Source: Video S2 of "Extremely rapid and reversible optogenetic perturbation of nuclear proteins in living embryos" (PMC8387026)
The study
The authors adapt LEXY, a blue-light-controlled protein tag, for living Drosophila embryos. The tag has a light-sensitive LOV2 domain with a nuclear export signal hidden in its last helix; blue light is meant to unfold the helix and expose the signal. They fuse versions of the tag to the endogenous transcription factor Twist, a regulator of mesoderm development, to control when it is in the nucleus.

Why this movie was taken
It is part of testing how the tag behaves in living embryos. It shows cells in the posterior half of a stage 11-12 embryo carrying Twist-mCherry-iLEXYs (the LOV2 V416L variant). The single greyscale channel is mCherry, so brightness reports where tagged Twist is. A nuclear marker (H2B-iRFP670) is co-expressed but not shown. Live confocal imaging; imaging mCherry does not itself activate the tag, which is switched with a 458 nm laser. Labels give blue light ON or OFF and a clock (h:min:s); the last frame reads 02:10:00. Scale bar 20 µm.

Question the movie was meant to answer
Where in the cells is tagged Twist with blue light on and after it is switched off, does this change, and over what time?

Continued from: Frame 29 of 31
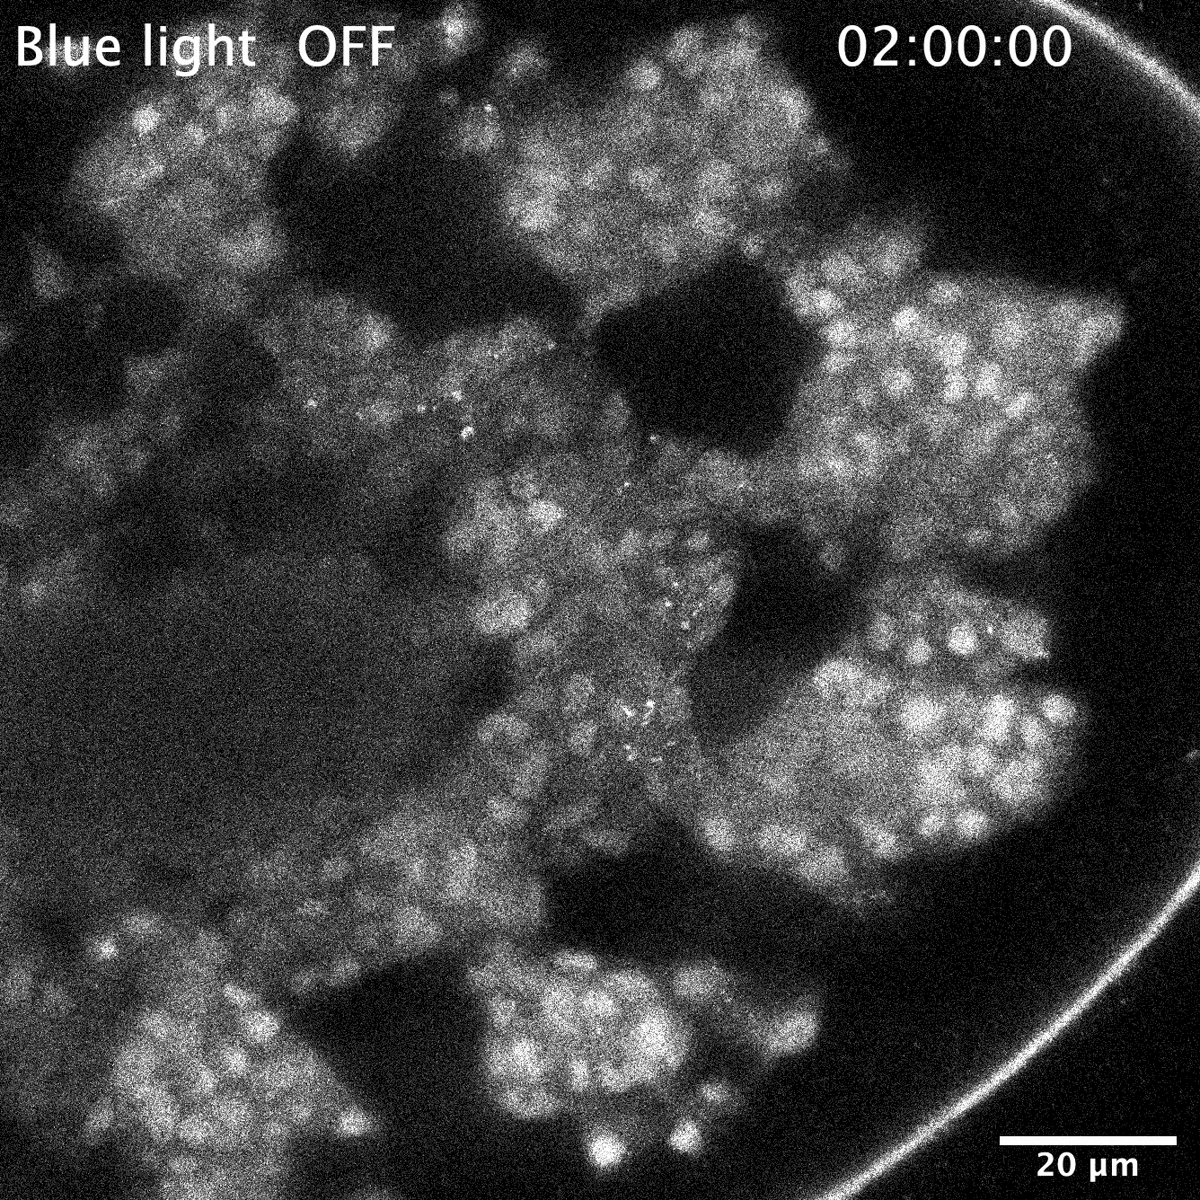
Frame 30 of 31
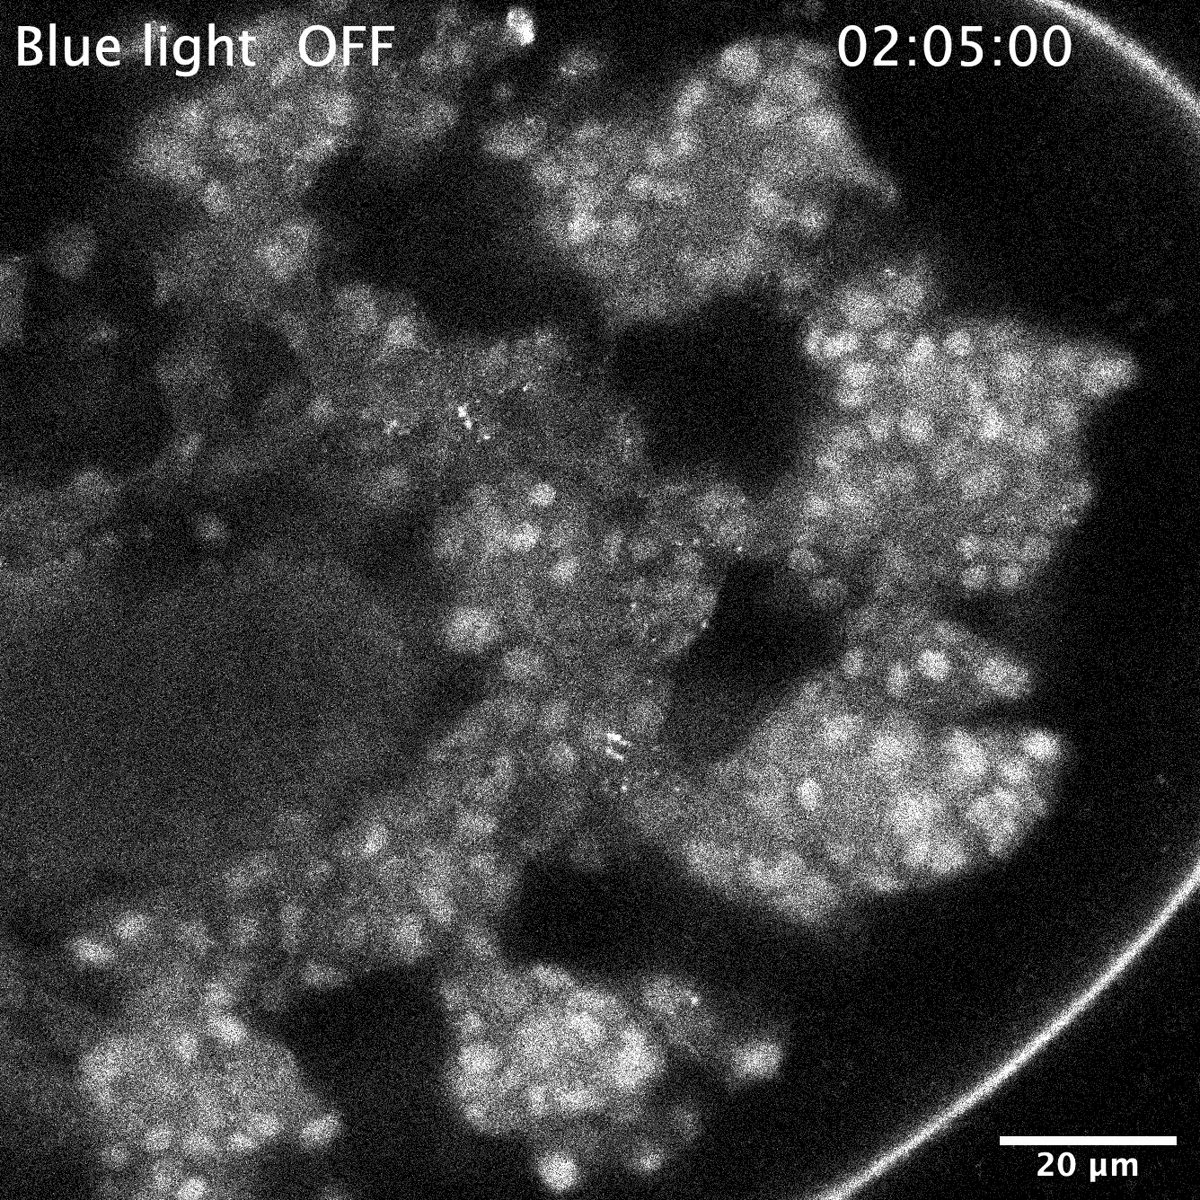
Twist stays enriched in the nuclei at 125 min, and this interval gives little evidence of further net import. Nuclei in the dorsal-side posterior block remain distinct: several line its inner edge, and a small cluster appears at its posterior-facing edge. Meanwhile, those in the ventral-side block blur slightly. Because nuclei appear in one block and blur in another without an overall gain in contrast, the plane is probably sampling different cells of a population near import-export balance. Signal between nuclei stays above the surrounding tissue, so cytoplasmic Twist persists.

The mesoderm slides another 4-6 µm in 5 min around the posterior pole, about the same pace as before, consistent with continuing germ-band retraction. The cells linking the angular body to the ventral-side block are now faint and the body is rounder, so its membership in an extended group is less certain. Bright specks persist in the inner tissue, which makes detector noise unlikely and leaves lysosomal mCherry or autofluorescence possible.

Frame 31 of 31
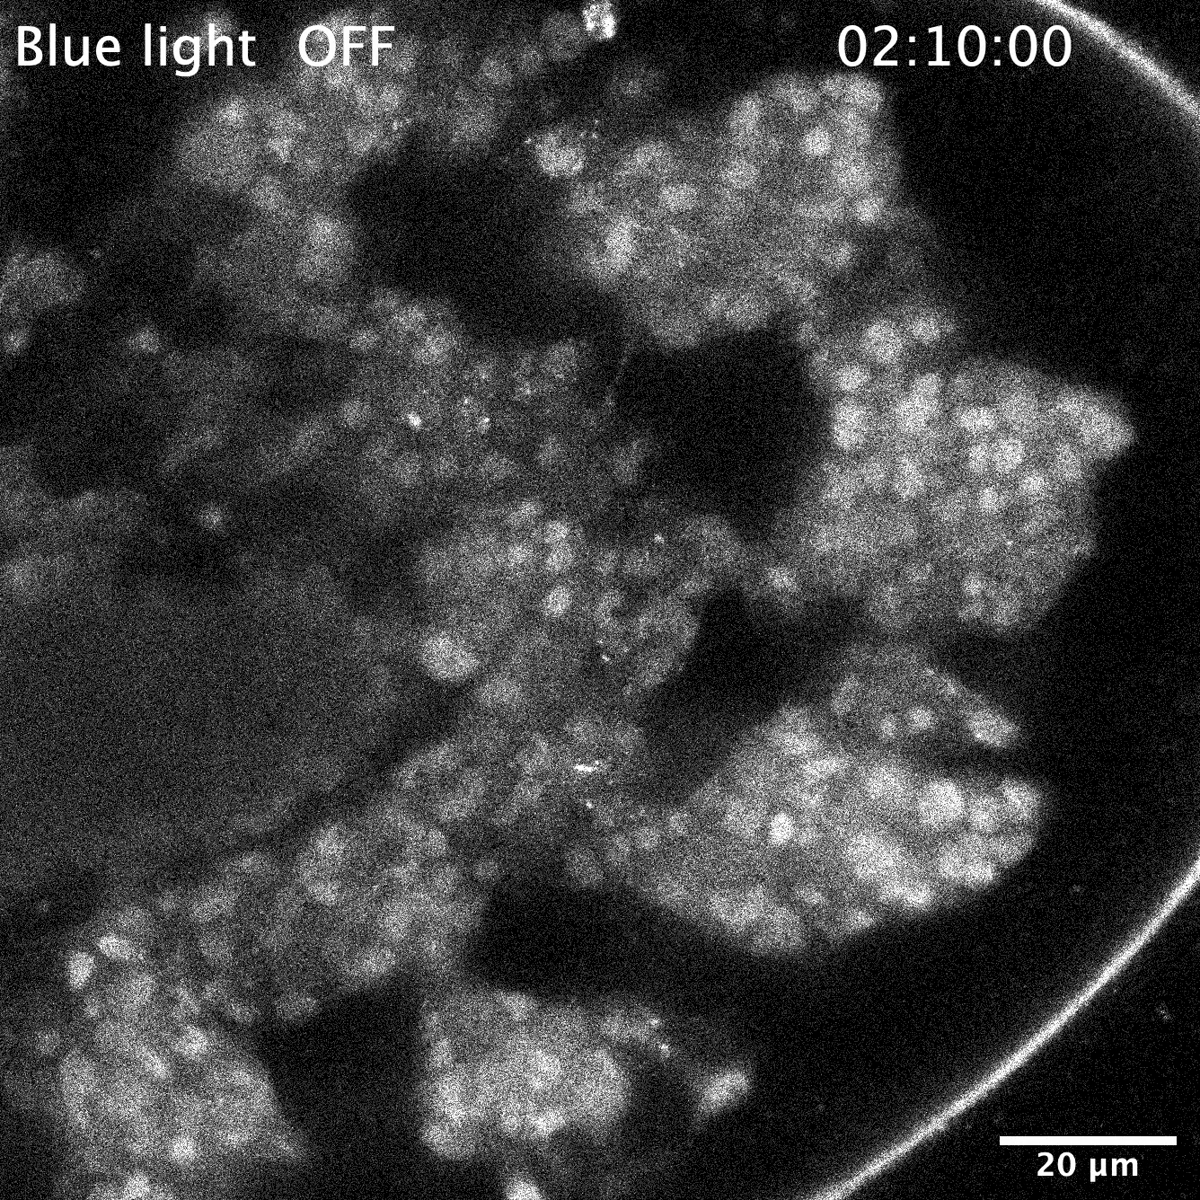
Twist remains enriched in nuclei at 130 min with no clear further gain, as expected if import and residual export are close to balance. Individual nuclei make this firmer than block averages: three in the small group beside the posterior-most block's cleft, and one compact bright nucleus inside that block, can be followed over these 5 min at similar contrast. A few more nuclei resolve along the block's inner edge and in the inner tissue, but these may have entered the plane.

Over the movie, nuclei pass from Twist-depleted in light, to even at about 20 min of darkness, to weakly enriched by 35-40 min, with most of the visible gain by about 110 min. The return is probably partial: the clearest nuclei here are about 1.5 times their surroundings, whereas unlit nuclei in a companion movie of tagged Twist are 2-3 times their cytoplasm. That comparison is rough, because the other movie is at higher magnification and may differ in stage and tag version. If the tag decayed as purified V416L LOV2 does (PMC3867380), about a sixth of it would still be lit.

Mesoderm still slides 4-7 µm around the posterior pole, consistent with germ-band retraction. The bright specks travel with the tissue, so they probably lie within it.

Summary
Twist normally works in mesodermal nuclei. Here its location depends on a balance: import carries it in, while light-exposed export signals should let CRM1 carry it out. Under blue light, Twist-mCherry filled the segmental mesoderm and left faint, darker, probably nuclear patches, so export prevailed. When the light went off (00:00), Twist returned gradually. The dark patches faded by 5-10 min, distribution was nearly even at 15-20 min, and a weak nuclear excess appeared by 35-40 min. Nuclei became distinct in many blocks by 70 min, and most visible gain was over by about 110 min. Thereafter overall contrast stayed level until 130 min, with nuclei appearing in some places and blurring in others, suggesting near-balance seen through changing optical planes. Cytoplasmic Twist persisted throughout. Meanwhile, the mesoderm subdivided and, from about 45 min, slid around the posterior pole, speeding up from roughly 1-2 µm to 4-6 µm per 5 min, in a pattern consistent with germ-band retraction. These movements continually replaced the cells in view.

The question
The movie answers partly: the direction is clear, the kinetics only approximate. With blue light on, Twist is mostly cytoplasmic and nuclei are mildly depleted (frames 1-5; the clearest are about 20% dimmer than their surroundings). In darkness it becomes even by about 20 min (frame 9), weakly nuclear by 35-40 min (frame 13), and clearly nuclear in many cells by 70-110 min (frames 19-27), with little uniform gain afterwards (frames 29-31). Recovery therefore takes tens of minutes to nearly two hours. Export speed is not shown, because export is already established when the movie begins; in a companion movie of tagged Twist, the bright nuclear signal is lost within the first 30 s frame of blue light. Unlit nuclei there are 2-3 times their cytoplasm, against about 1.5 times for the clearest nuclei here at the end, so recovery is probably incomplete, though stage, magnification and tag version may differ. Without the nuclear channel or tracked cells, I cannot give a half-time.

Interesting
Twist's nuclear signal keeps rising for well over an hour. Slow tag decay could explain this: purified V416L LOV2 reverts with a time constant near 72 min (PMC3867380). However, another slow LOV2 variant relaxes about tenfold faster in cells (PMC7547724), so slow import, residual dark export, new synthesis or development may contribute. I am fairly confident of the slow rise, but not of its cause. Measuring tag decay in the embryo or comparing a faster LOV2 variant would test the first idea; photoconvertible Twist-iLEXY would separate old from new protein, CRM1 inhibition would test residual export, and a never-illuminated embryo would control for development.

Nuclear Twist differs between neighbouring cells and between blocks and inner tissue. This could reflect high- and low-Twist domains, with the inner tissue possibly visceral mesoderm. I am moderately sure of the differences and unsure of their meaning, since depth contributes. Three-dimensional tracking with H2B and tissue markers such as Biniou would test it.

Small bright specks become more numerous in the inner tissue after about an hour of darkness and travel with it. They could be mCherry in lysosomes, debris from dying cells taken up by neighbours, or autofluorescence. Their presence is clear; their identity is a guess. Lysosome and caspase reporters, plus untagged embryos, would distinguish these.

